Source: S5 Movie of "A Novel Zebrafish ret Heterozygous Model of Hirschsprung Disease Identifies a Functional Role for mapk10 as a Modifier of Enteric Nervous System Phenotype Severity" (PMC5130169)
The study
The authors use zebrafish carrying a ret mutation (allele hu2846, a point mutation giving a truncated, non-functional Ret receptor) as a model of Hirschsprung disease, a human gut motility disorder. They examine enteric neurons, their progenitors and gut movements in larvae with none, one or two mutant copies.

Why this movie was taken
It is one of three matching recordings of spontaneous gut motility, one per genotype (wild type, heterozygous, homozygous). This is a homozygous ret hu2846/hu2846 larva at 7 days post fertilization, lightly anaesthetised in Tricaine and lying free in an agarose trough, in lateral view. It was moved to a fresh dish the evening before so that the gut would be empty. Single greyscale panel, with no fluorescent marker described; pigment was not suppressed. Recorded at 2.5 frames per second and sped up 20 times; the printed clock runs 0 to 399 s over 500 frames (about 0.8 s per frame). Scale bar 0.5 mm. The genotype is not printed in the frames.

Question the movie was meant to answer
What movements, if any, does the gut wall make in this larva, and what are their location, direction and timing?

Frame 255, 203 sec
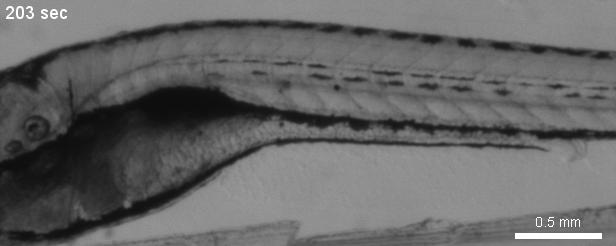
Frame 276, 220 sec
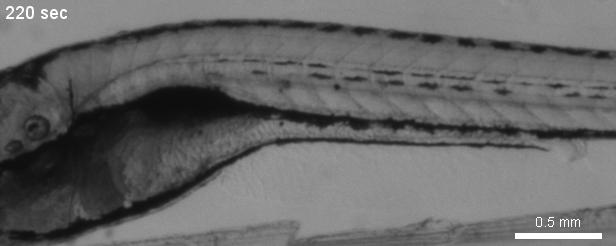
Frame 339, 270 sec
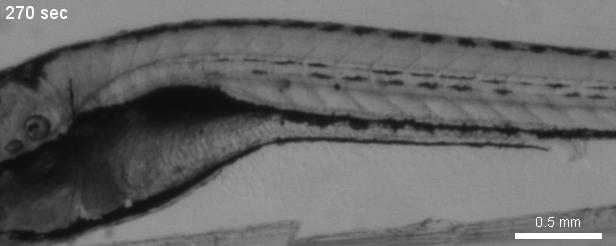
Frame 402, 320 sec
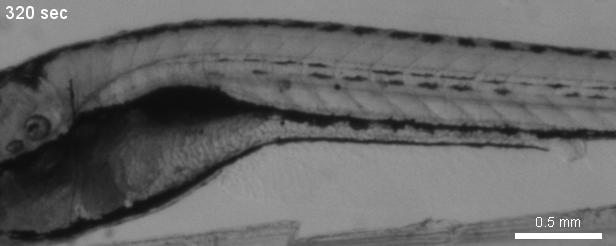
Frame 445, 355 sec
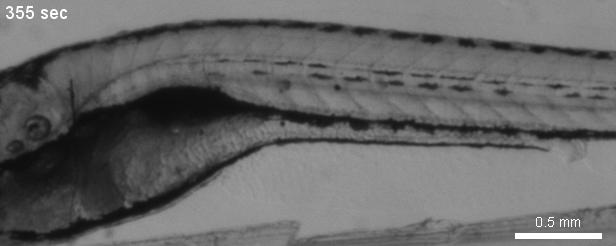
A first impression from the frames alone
The junction keeps its pace while some contraction waves stall, all of them in the second half. Fronts continue to pass the rear bulb about every 17–18 s, but those at about 217, 269, 285 and 337 s fade there without crossing the bulb. A deep, full wave returns at 298–316 s. By the notes' count, none of 12 fronts before 212 s stalled and 4 of 11 did afterwards. Random scatter would give that split about 4% of the time, but the split point was chosen after seeing the data. The pacing site and the muscle ahead can therefore fail separately. Known pacemaker tissues can show conduction block, so intermittent block or weak muscle response is an inference. A deepening Tricaine effect, changed posture after the small trunk shift at 212–217 s, or sparse residual neurons gating wave reach are alternatives.

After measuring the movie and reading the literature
Some gut waves fade early, as in relatives
In a fish larva of a strain with almost no gut neurons, three or four of about 22 contraction waves died out part-way while later waves still came at roughly the expected times, but a larva with one working gene copy showed more of these fading waves, so they are not special to neuron loss.

Some contraction waves in this ret homozygote do die out before crossing the intestinal bulb, but the proposed failure of muscle ahead of an intact pacing site is not shown. No test of excitation is possible from this movie, and the rigid-clock test was inconclusive.

In drift-corrected maps the waves run from anal to oral about every 17.5 s. Waves leaving the rear bulb at about 211, 262 and 280 s leave the front bulb weak or still, and a fourth, at 333 s, is borderline: one scoring gives 4 of 22 beats, another 3 of 21. A full wave returns at 298 s. Sharpness and stationary texture argue against hidden waves.

Three parts of the finding do not hold as written. Concentration in the second half is not significant once the choice of split is allowed for (p 0.28). The rear bulb loses about three quarters of its movement, so the junction keeps only its approximate timing. And five late beats are weak behind but strong in front, through hidden propagation or a new start further forward, which the movie cannot separate.

The same rule applied to the sibling genotypes counts 8 of 22 front-weak beats in the heterozygote and 2 of 28 in the wild type, the last insecure because the gut shifts. Heterozygotes have neurons in the bulb. Fading waves are therefore not peculiar to neuron loss; with one larva per genotype, no rates can be compared.

I favour ordinary waxing and waning on a roughly steady pacemaker (about 55%). Run-down under Tricaine or fatigue is a serious rival (about 25%), because rear amplitude falls almost throughout (rho -0.81). Published work cuts both ways: waxing and waning occurs under nerve block in rodent intestine, but in two other mouse preparations grouping disappears when nerves are blocked.

The source paper's map of this movie already shows the main pause as a gap between two brackets, at about 272-300 s, while its text calls homozygous bulb motility nearly continuous. It does not describe the single shortened waves. What is left as new is small: a pause and recovery in one larva expected to have very few enteric neurons, with the next three beats close to the earlier rhythm. Residual bulb neurons are reported in the genotype and were not mapped here. The deciding experiment is muscle calcium imaging in many homozygotes, with wave reach scored blind and Tricaine varied.

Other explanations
1. Run-down (Tricaine, fatigue), alone or superimposed: about 25%. For: rho -0.81 in the rear, -0.64 mid. Against: recovery at 298-316 s and strong front motion at beats 441 and 463 (0.83, 0.82), though 441 overlaps a trunk twitch. 
2. Conduction block with normal excitation behind: about 8%. For: beat 353 is 0.83 rear, 0.59 mid, 0.07 front of reference. Against: reach varies; five late beats (287, 309, 397, 441, 463) are weak in the rear yet strong in front. These could be hidden propagation or waves newly started in the mid or front bulb; the data cannot separate these. 
3. Residual bulb neurons gating reach: about 7%. For: a few HuC/D neurons remain in the homozygous bulb. Not mapped in this larva. 
4. Tilt, defocus or pigment hiding waves: about 3%. Against: front sharpness 2.52 in the silent window v 2.49-2.54 before; drift within about 1 px. Mid-bulb sharpness does fall, 2.78 to 2.57, and rear from 3.24 to 3.09, about 5-8%, too little to abolish motion. 
5. Trunk twitch as trigger: about 2%. Clear outliers only at frames 29 and 444-445; the small shift at 263-265 accompanies the first stall only.

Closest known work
Nearest: PMC3989585 (opened): review of waxing and waning, clustered slow-wave activity, prominent under nerve conduction block, attributed to interacting pacemaker networks. Same: fast rhythm with modulated strength without nerves. Differs: rodent intestine. What is left as new: only a wave-by-wave description in a zebrafish ret larva. 
PMC5130169 (opened, source): same movie, pause plotted, reach not measured. 
PMC7817771 (opened): mouse intestine, rhythm persists without nerves but clusters do not; counts against nerve-free grouping. 
PMC11363105 (opened): embryonic mouse gut, alternating high/low frequency abolished by tetrodotoxin; also counts against. 
PMC8821699 (opened): zebrafish larval muscle calcium imaging, weak regular movements at 1.7 per min at 7 dpf moving caudally; differs in direction, and the opened passages describe no stalls. 
PMC6357389 (opened): zebrafish shank3 gut contraction rate; passages read do not score reach. 
PMC4572367: could not be opened.

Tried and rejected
Rigid clock: not separable from surrogates in the homozygote or wild type, separable in the heterozygote. Split-point significance: not upheld, p 0.28. Late rear strength does not predict late front strength (rho -0.47, p 0.14), although over all beats it does (rho 0.53, p 0.011). Optical flow: noisier, same picture. Duplicates, drift and defocus: no explanation. Sensitivity: below 0.3 of reference the front-weak counts are 2 of 21, 4 of 22 and 1 of 28, and below 0.5 they are 4, 11 and 5 (homozygote, heterozygote, wild type). Front-band peak times in weak beats are unreliable. Source passages were seen in a check before measurement was finished, so reading was not blind.

